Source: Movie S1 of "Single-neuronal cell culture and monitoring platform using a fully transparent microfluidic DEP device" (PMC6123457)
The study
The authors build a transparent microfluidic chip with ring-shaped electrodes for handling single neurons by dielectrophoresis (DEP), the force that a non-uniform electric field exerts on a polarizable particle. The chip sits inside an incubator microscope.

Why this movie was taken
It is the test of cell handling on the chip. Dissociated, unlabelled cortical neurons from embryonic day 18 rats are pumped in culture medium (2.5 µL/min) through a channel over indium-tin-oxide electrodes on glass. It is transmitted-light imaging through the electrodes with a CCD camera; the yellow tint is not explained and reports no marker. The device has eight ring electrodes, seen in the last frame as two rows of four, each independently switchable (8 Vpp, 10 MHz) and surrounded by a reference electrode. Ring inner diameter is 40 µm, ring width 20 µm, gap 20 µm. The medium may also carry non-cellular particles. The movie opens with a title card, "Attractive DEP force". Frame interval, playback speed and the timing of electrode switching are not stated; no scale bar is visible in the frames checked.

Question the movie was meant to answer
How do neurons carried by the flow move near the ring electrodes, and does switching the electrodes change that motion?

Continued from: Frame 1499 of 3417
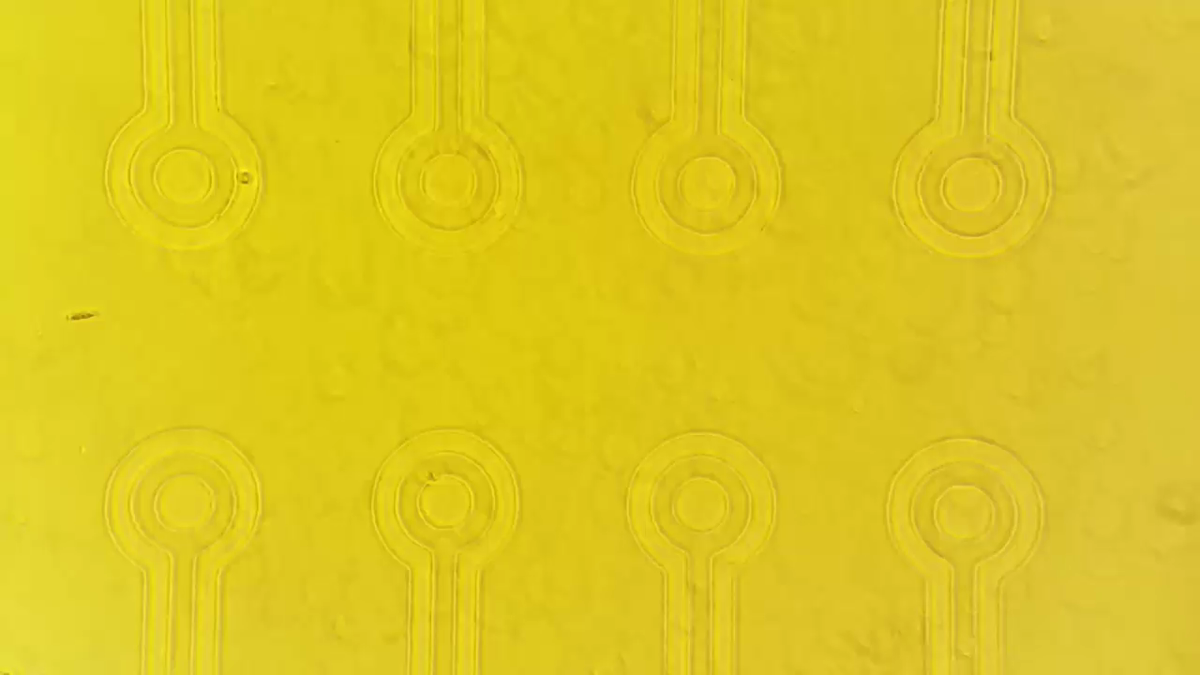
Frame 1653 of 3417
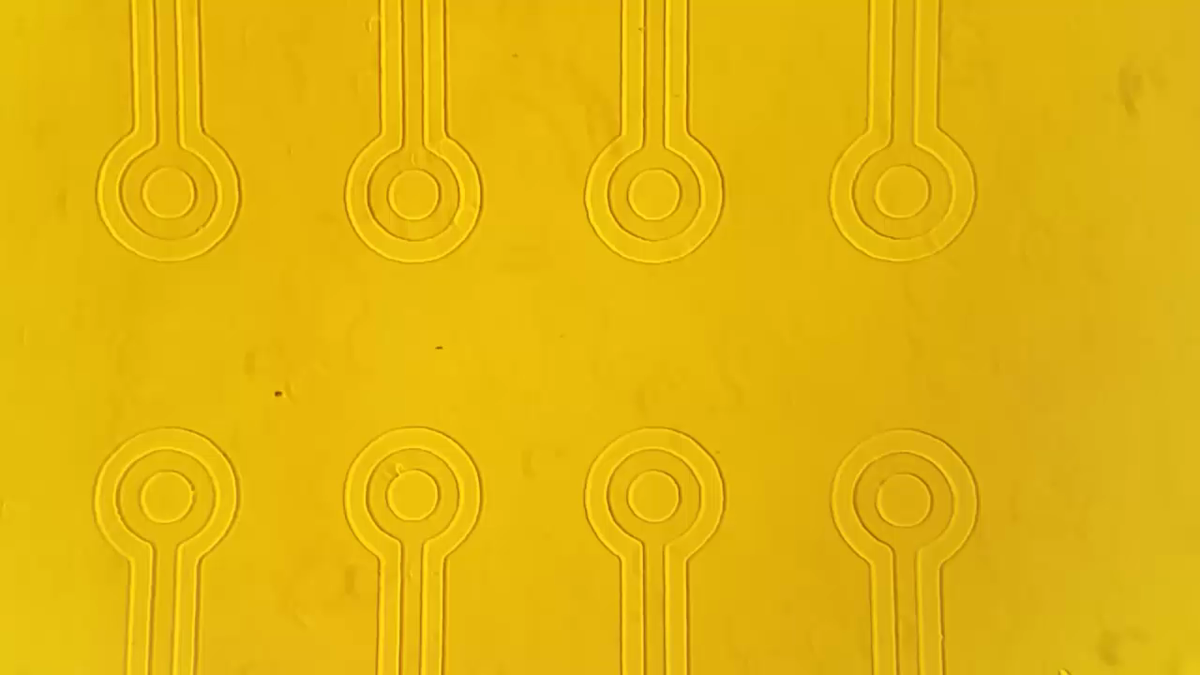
The fourth ring now holds the second candidate neuron, completing its passage along the row. The soma reaches the upstream electrode at its free-drift speed of about 2 µm per frame, then crosses the inner edge at nearly 4 and stops abruptly. It stays about 12–13 µm downstream of the ring's centre for roughly 100 frames, its margin just inside the inner edge. An inward surge that ends inside the opening, rather than on the edge, fits a weak-field pocket (negative DEP) balanced against drag; the lack of braking at the gap again suggests that the field came on late.

The rod, which I had read as stuck to the floor, starts moving downstream again while the soma stays put, so its adhesion was temporary at most. It also shows that medium is still flowing past the held neuron.

The recording then cuts to another trial without showing a release. Every ring is empty, and two specks lie between the rows; the larger is about 6 µm, small for these somata, so its identity is uncertain.

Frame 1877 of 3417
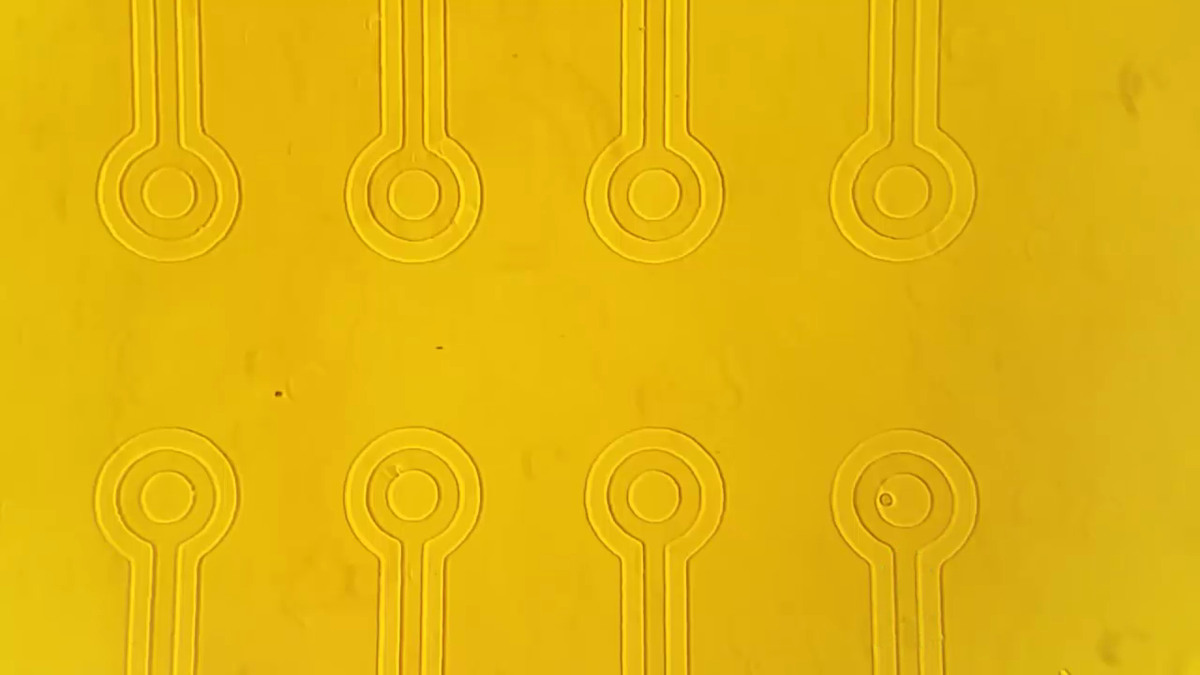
A third candidate neuron, a round soma about 9–10 µm across without visible neurites, is carried in by the medium and trapped in the first ring of its row. It drifts at about 3.5 µm per frame, on a path roughly 15–20 µm to the side of the ring's midline, and reaches the inner electrode edge near the feed line still undeflected. It then jumps about 14 µm inward to the midline within six frames, while also crossing the centre, and stops about 12–15 µm downstream. It stays there for some 70 frames; the last two dozen frames repeat one still image, so they add no evidence of holding.

The sideways shift is the telling part: streamwise drag should not centre a cell, and attraction to strong field would probably have kept it at the edge. Being pushed off that edge supports a weak-field pocket (negative DEP), with drag setting the downstream offset. The suddenness of the shift suggests switching as the cell arrived, but nothing clearly drifting past confirms continued flow.

The two specks between the rows never move, so they are probably stuck debris rather than travelling cells.

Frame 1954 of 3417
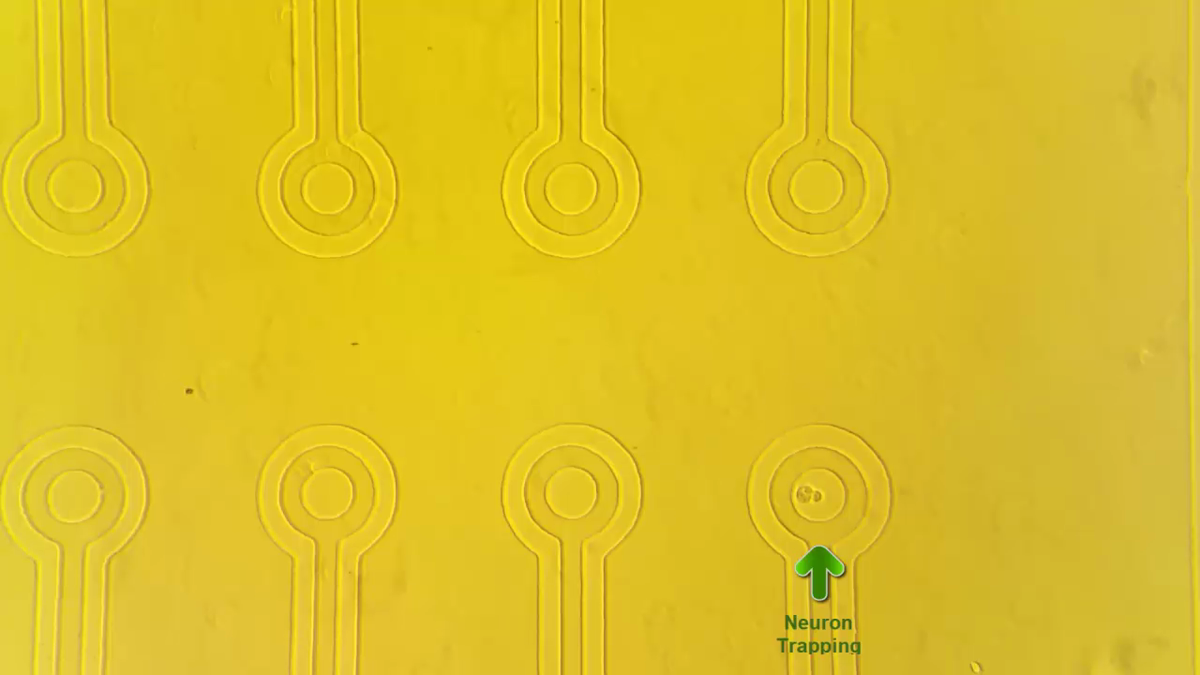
The recording cuts to a new trial, so the third candidate's release is not shown. The medium now delivers a small aggregate, and the first ring traps it. A rounded body about 11–12 µm across, joined to a smaller one of about 7–8 µm, suggests incompletely dissociated cells, or one soma carrying a fragment or bleb.

The aggregate drifts at about 4 µm per frame, faster than the single somata, and about 25 µm to the side of the ring's midline. Over the gap it is still undeflected and unslowed. While crossing the electrode it shifts about 20 µm inward, then stops roughly 8 µm downstream of centre. This repeats the centring seen before and supports a weak-field pocket (negative DEP), probably switched on late.

Once held, the pair swings from across the stream to along it, larger body downstream, probably through drag, an electrical torque, or both. DEP force grows with particle volume, so the trap need not select single neurons. The hold is brief so far.

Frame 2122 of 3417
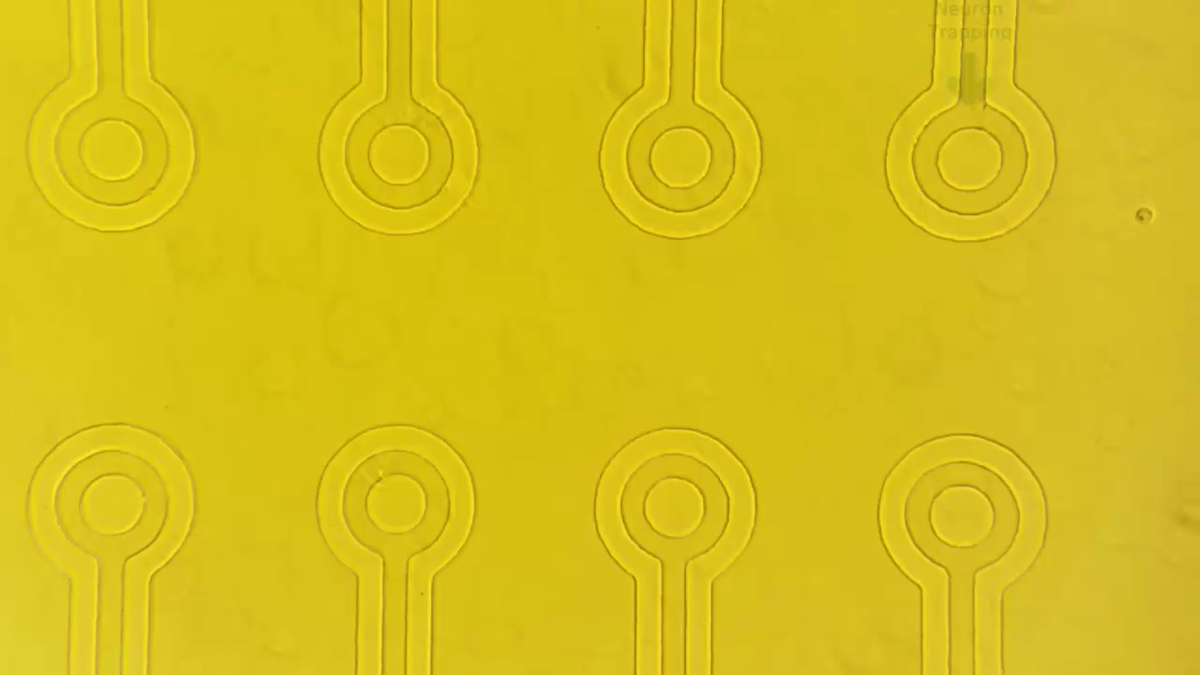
The trapped aggregate holds for about 85 frames, then loses a little ground to drag without visibly escaping. It slides about 5 µm downstream over 28 frames and only about 2 µm over the next 28, turning oblique as its larger body reaches the inner electrode edge. A smaller particle, perhaps a cell or debris, passes between the rows at a steady 5 µm per frame, so medium is still flowing.

A freed aggregate would be expected to drift far faster than this, so something still resists drag. The slowing could mean that the pair is settling into a new balance against a weak-field barrier (negative DEP), but attraction to the edge, brief adhesion or a slow start to release would also fit. The pair's lopsided shape probably lets drag or the field twist it.

The recording then cuts to another trial without showing an escape. A round candidate soma, about 11 µm across and without visible neurites, now lies well upstream of an empty first ring in the other row, where drag should dominate.

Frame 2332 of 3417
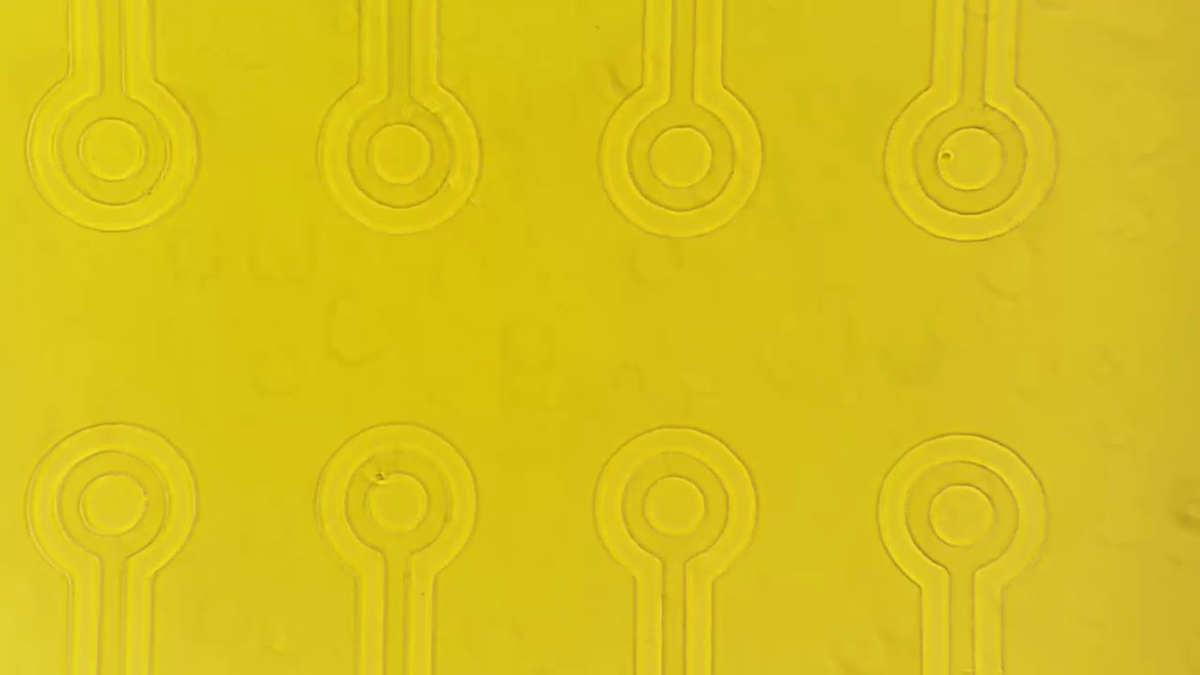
The medium carries this fourth candidate soma toward its ring well off the midline, and a local force draws it into the opening and holds it. The cell drifts at about 2 µm per frame, staying some 34 µm to the side with no deflection even on reaching the gap. It then crosses the electrode, moving about 29 µm sideways in 35 frames, and creeps to a stop about 15–16 µm downstream of centre, staying there for about 105 frames.

This is the largest single-soma deflection so far and a strong sign of field-driven motion, since uniform drag would have carried the cell past. Crossing the electrode into the opening favours a weak-field pocket (negative DEP), switched on late, but the soma rests near the inner edge, where attraction could also hold it.

The soma looks smaller while electrode focus stays similar, so its height probably changed during capture. When focus later shifts it sharpens again, as does the stationary particle at another ring, so levitation remains unproven and real shrinkage unlikely. Nothing clearly drifts past to confirm flow.

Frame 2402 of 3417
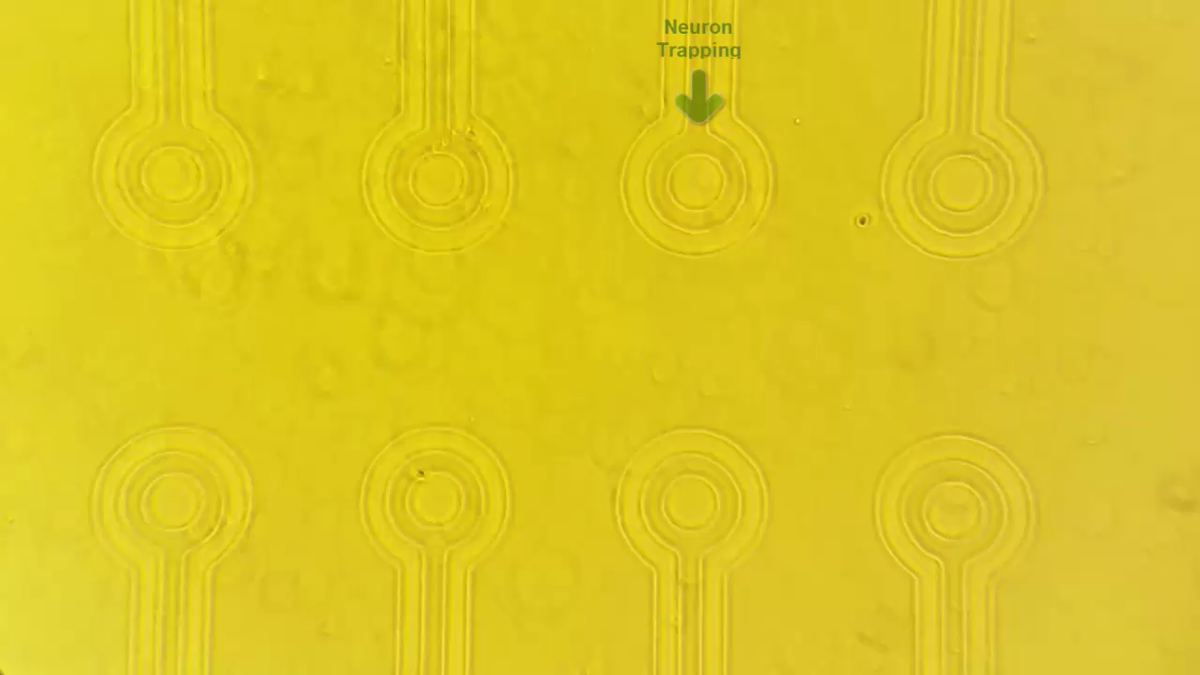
The fourth candidate soma stays held in its ring for nearly 60 more frames, about 16 µm downstream of centre, with no drift beyond 1–2 µm. Its capture now lasts more than 160 frames in all. If medium is still flowing, the opposing force matches drag closely, but no object clearly drifts past to confirm this. Its sideways entry remains the best evidence of a field-driven capture. The hold alone cannot rule out later adhesion to the floor, and the recording cuts to another trial before showing a release.

A compact, round candidate soma about 10 µm across, without visible neurites, now lies just beyond the first ring of the row and upstream of the second, which is marked for trapping. It may be the same cell or a new one. It sits roughly 65 µm outside the second ring's gap and nearly 30 µm off the midline, so drag should still dominate. That offset makes any later inward turn a useful test of attraction into the ring.

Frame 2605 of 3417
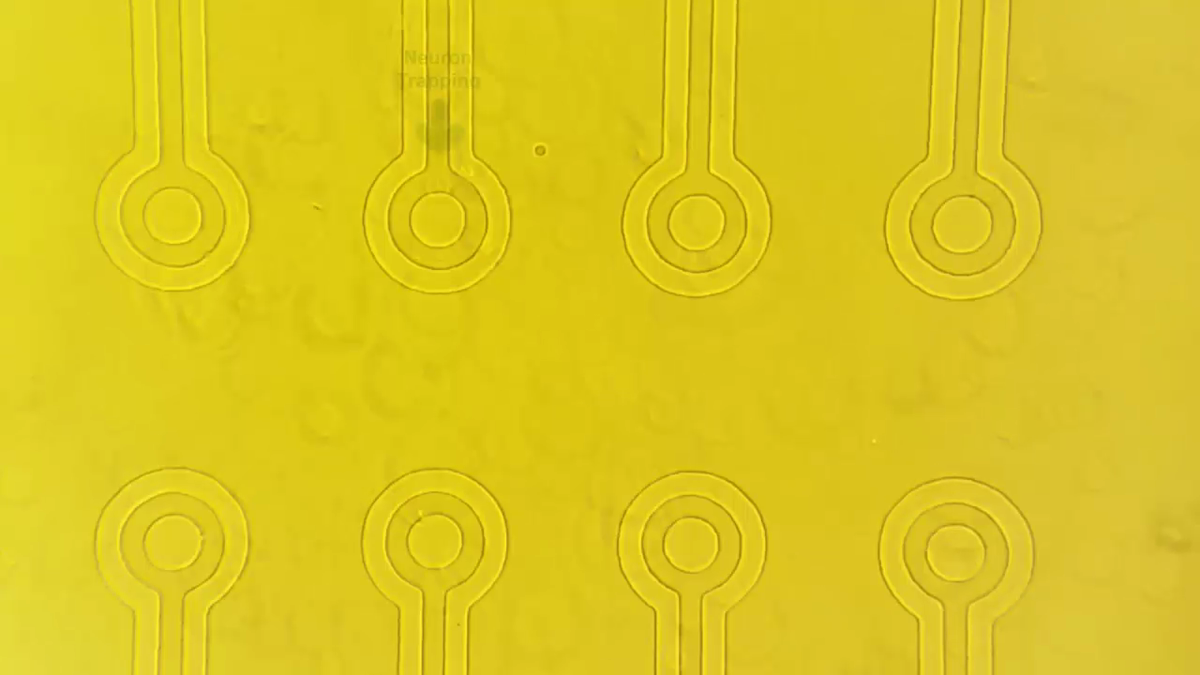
The candidate soma passes the test set by its off-midline approach: it turns inward at the second ring and is held there. The medium first carries it about 130 µm in 34 frames, while its sideways offset falls only from about 29 to 21 µm. By then it is at the inner electrode edge. Over the next 34 frames it moves about 12 µm inward, then stays within a few micrometres for some 100 frames, oblique to the flow and roughly 17 µm from the centre. Leaving that edge favours a weak-field pocket (negative DEP), although its margin stays close enough for attraction to the edge to remain possible.

A tiny particle, drifting past on the feed-line side, is drawn into the same opening from the opposite direction just after the soma. Two bodies converging from both sides point to a local inward force, and show that the ring does not select cells. The particle then closes on the soma and passes to its downstream side, perhaps through mutual electrical attraction or drag.

Late in the hold a thin, bent filament sweeps by at about 3 µm per frame, so medium is still flowing past the held soma. The recording then cuts without showing a release. A round soma of about 9 µm now lies outside the empty third ring, about 50 µm off the midline.

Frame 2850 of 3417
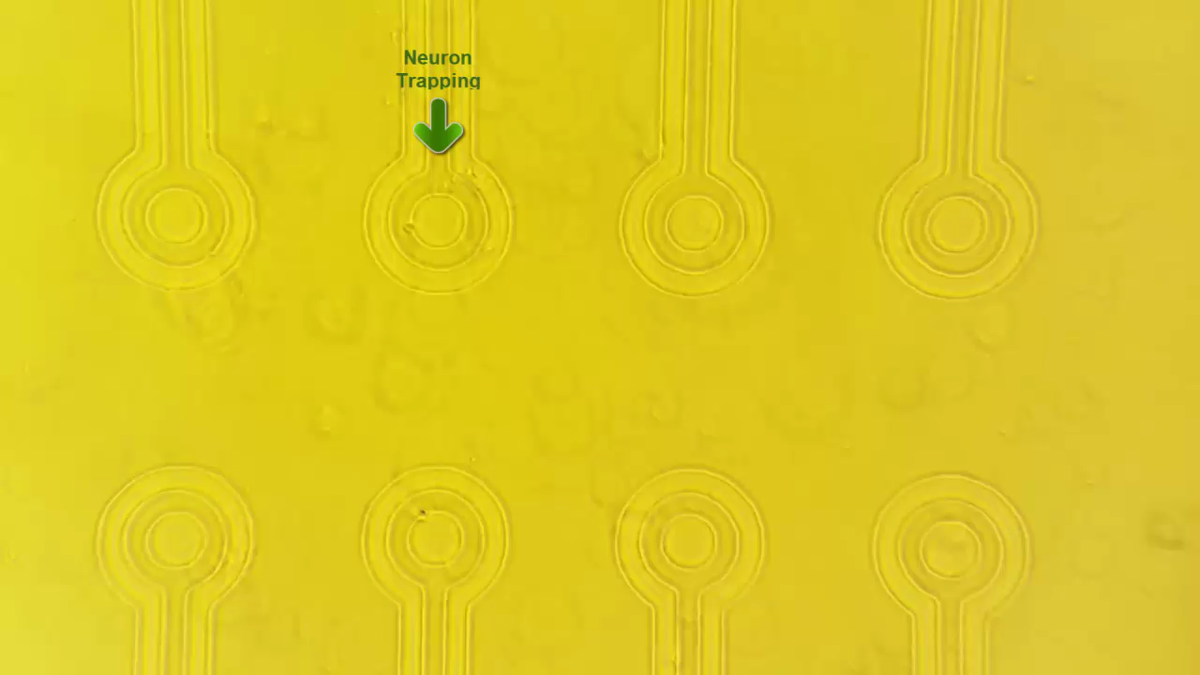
The third ring pulls in the candidate soma from well off its midline and holds it against running flow. The medium first carries the cell about 80 µm in 41 frames, while its sideways offset falls only from about 55 to 46 µm, leaving it at the feed-line neck. Over the next 41 frames it moves about 40 µm inward, across the electrode into the opening, but only about 13 µm downstream. That is the largest sideways deflection so far, and drag along the channel would not produce it. A tiny particle between the rows keeps drifting at 3–4 µm per frame, so stopped flow is not what holds the cell.

Leaving the gap and crossing the electrode favours a weak-field pocket (negative DEP). The soma then creeps from about 10 to 16 µm downstream of centre and pauses, its margin close to the inner edge. A further apparent step of 5–6 µm comes as focus shifts, so it may be optical rather than slippage.

The cell dims to a bright dot during capture while the electrodes stay sharp, then begins to regain its outline as focus shifts, so its height probably changed; real shrinkage is unlikely.

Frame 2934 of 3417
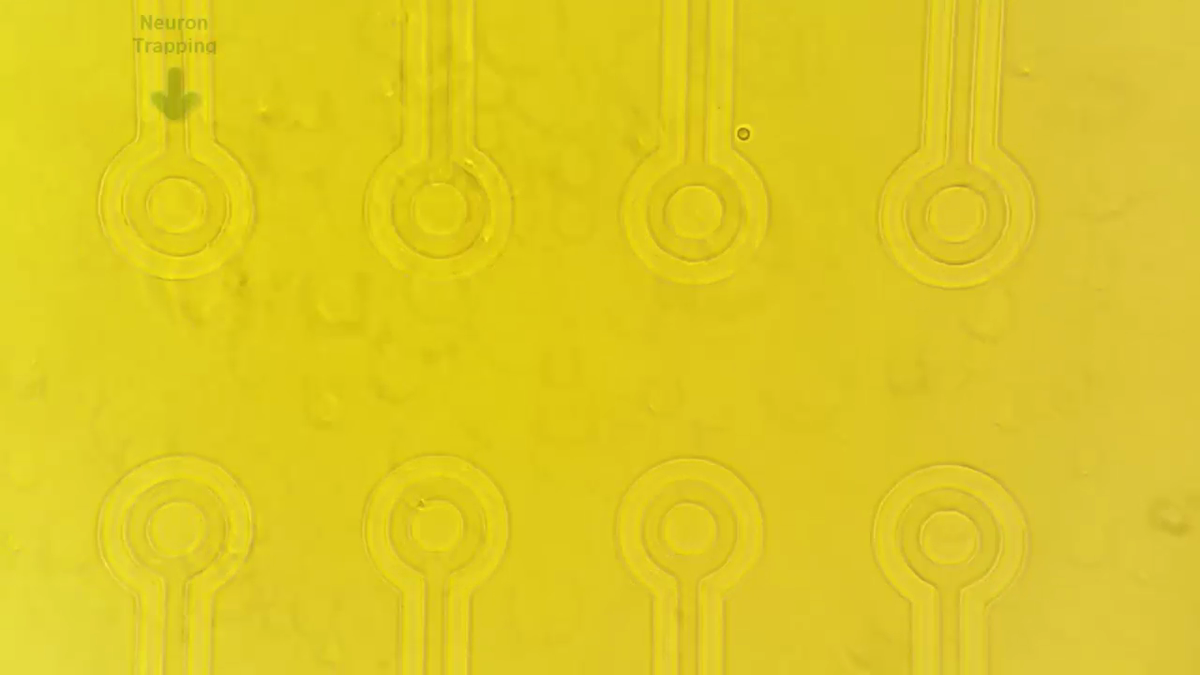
The force on the soma in the third ring now balances drag, and the soma does not slip out. Its apparent offset falls back from about 21 to 15–16 µm downstream of centre over some 80 frames, just inside the inner electrode edge. Focus is still changing, so part of this return is probably optical, but it ends where the soma had settled before, which argues against a release having begun. No clear tracer shows that medium is still flowing. The strongest field is expected in the gap between ring and reference electrode, so a cell here could sit inside a weak-field pocket (negative DEP). Local attraction to the edge or later adhesion also remain possible.

The recording then cuts without showing a release. The third ring is empty, and a round soma about 10 µm wide, without visible neurites, lies just upstream of the second ring's feed line. Its upstream position suggests a different cell. The fourth ring, now marked for trapping, is more than 400 µm downstream, too far to act on the cell. If the cell passes the second and third rings undeflected, they would serve as useful controls.

